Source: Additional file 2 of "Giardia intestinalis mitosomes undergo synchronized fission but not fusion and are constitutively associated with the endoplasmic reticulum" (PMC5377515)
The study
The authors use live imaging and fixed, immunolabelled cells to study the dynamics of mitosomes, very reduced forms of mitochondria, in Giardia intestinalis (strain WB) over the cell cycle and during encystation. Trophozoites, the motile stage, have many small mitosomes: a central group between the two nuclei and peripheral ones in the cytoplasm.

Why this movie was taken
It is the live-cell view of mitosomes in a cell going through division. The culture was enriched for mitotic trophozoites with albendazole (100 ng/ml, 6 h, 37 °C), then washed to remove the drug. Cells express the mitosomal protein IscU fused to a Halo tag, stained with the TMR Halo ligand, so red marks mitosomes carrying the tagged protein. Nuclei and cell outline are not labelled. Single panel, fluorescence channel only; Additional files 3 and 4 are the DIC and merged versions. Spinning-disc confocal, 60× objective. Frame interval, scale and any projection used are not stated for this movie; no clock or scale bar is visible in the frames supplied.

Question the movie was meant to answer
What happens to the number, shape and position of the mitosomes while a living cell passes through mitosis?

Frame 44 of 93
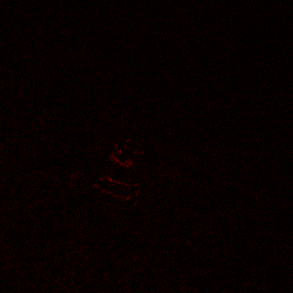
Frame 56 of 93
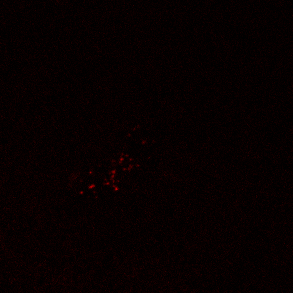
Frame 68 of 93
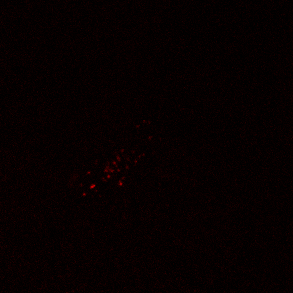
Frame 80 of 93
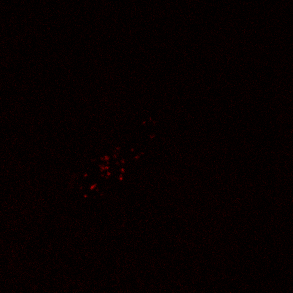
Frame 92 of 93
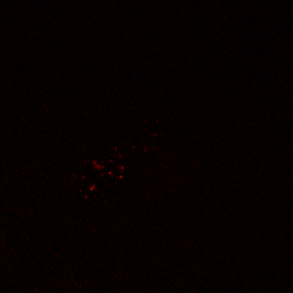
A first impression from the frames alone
The 'held' daughter slowly pivots in place about its rod-shaped mitosome, which the notes missed. Seen: the notes say the deep mitosomes stay put, but only the rod's position is nearly fixed. Relative to the rod, the upper neighbour, the outermost spot, the rod's own long axis and the lowest spot of the bridge-side string all turn in the same (counterclockwise) sense. By eye on the contact sheets this is roughly 30-40 degrees for the deep set over frames 50-92, and about 20 degrees for the more distant bridge-side spot, mostly after frame 60. The axis joining the two daughters changes by only a few degrees, so the pair as a whole is not turning. Inference: the daughter may be swivelling about a point of adhesion, perhaps its ventral disc, and so bending or twisting the bridge. Flagella are known to be needed for daughters to finish separating, and a steady swivel would add shear or torsion to a straight pull. It would also explain part of the movement of bridge mitosomes, including part of the 55-degree string swing, without any transport.

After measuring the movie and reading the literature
One still-joined Giardia daughter slowly pivots in place
In the one dividing Giardia cell filmed, one of the two still-joined daughters slowly turned by roughly 30 degrees around a nearly fixed point, seen both in its labelled mitosomes and in the matching transmitted-light movie, but what turned it is untested.

First, what is missing. There is one dividing cell (1 of 1), no labelled flagella or disc, and no experiment blocking flagella, so the cause cannot be tested here.

The cell comes to rest at about frame 45, its two daughters joined by a bridge. The first reader said that the daughter beside the stationary particles then pivots about a rod-shaped mitosome. The tracks support this. Between frames 50 and 92 all five tracked spots near the rod turn counterclockwise, by 27-47°. A single rotation of these spots and the rod reaches 37°, leaves 1.25 px of error against 6.5 px for a plain shift, and centres about 2 px from the rod. Debris stays still and the axis between daughters stays at 40-41°.

The fit is not clean. The rod's own axis turns only about 14°, spot angles differ, and a slight stretch remains, so deformation or some tilt accompanies the turn.

The transmitted-light movie is the key test. After correcting a fixed offset between channels, texture inside this daughter turns 30-32° in small steps, and 18-24° by direct matching of frames 63 to 91, against about 21° for the mitosomes. A brief twitch near frame 71, partly reversed, shows in both channels. Two results weigh the other way: the early turn, frames 51-61, is only 0-6° in direct DIC matching, and outside the twitch the frame-by-frame steps do not correlate significantly. I still judge that the daughter's body turned. It stopped near frame 87.

The turn explains part of the string's movement: it reduces the error for three of five spots and worsens it for two. A turn in the image plane would bend the bridge rather than twist it (inference).

The cause is inferred. Turn and sister displacement level off at similar times, and a flap on the upper edge collapses into a lump, which suits passive pull and retraction. Flagella turning an anchored daughter fit about equally well; anterior flagella have been proposed to drive rotation. A disc pivot is not shown. The sister's apparent counter-turn is contradicted by its mitosomes.

The source paper does not describe the turn (figures). The nearest paper opened, PMC9089883, reports daughters swimming apart, long-lasting bridges and stalling under fluorescence filming. Hardin 2017 could not be opened. What is left is a modest, real movement in one drug-enriched, laser-exposed cell.

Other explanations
1. Stage drift or registration: excluded, debris <=0.2 px; about 0.01. Fluorescence and DIC are offset by a fixed (11,-25) px, corrected in the authors' merge, and a fixed offset cannot make a rotation.
2. Focus or tilt alone: about 0.05. Against: scale 0.98, stable radii, DIC agreement. For: affine values 1.07/0.90, 12-20° spread between spots. Depth was not recorded, so a partial contribution is not excluded.
3. Independent organelle movement or deformation alone: about 0.04. Against: five of five near spots and the DIC texture turn the same way. For: rod axis only 14°, and 2 of 5 string spots oppose the prediction; deformation is needed in addition.
4. Whole pair turning: excluded, axis 40-41°.
5. Photodamage or stalled cytokinesis as context, about 0.4 as a contributor: PMC9089883 saw stalled mitotic cells when filming fluorescence and here a lump forms. It would not deny the turn but could make it unphysiological; untested.

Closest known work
Nearest opened: PMC9089883 (passages): Giardia daughters detach and swim in opposite directions to drive furrowing and abscission, the bridge can persist for seconds to tens of minutes, fluorescence filming can stall cytokinesis. Same: separation with a persistent bridge. Left as new: one measured in-plane turn of one held daughter, in one cell.
PMC3150270 (passages): attached interphase cells keep beating ventral flagella; anterior flagella proposed to give rotational movement. Differs: not dividing.
PMC8422661 (passages): central mitosomes are tied to caudal axonemes, so such spots could move with the body; no daughter pivot in passages read.
PMC8011197, PMC8552679: opened, no pivot in the passages. PMC6562232: opened by keyword, no match.
PMC5530689 (Hardin 2017, flagella and force in Giardia cytokinesis): not in the open collection, so not read; it is the most relevant unread source.

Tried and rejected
First DIC registration used uncorrected fluorescence coordinates and gave -3 to +9°; discarded after the (11,-25) px offset was found, and redone. The synthetic 30° control recovers 30°, but it is an easy, noise-free test. One rigid body including the bridge-side spot: rejected. Rotation as full explanation of string movement: rejected, though it reduces the error for 3 of 5 spots. Sister counter-turn: DIC -13°, -10.5° frame by frame, but fluorescence gives +14° from two spots and -19 to +10° jackknife from three; not claimed. DIC twitch was first detected one frame earlier in a check (+6.4° at frame 70, where fluorescence shows -1.4°) than in fluorescence. Particles beside the cell shift about 1.3 px; the cell touches them, so they were not used as a control. Searches found no Giardia daughter pivot.

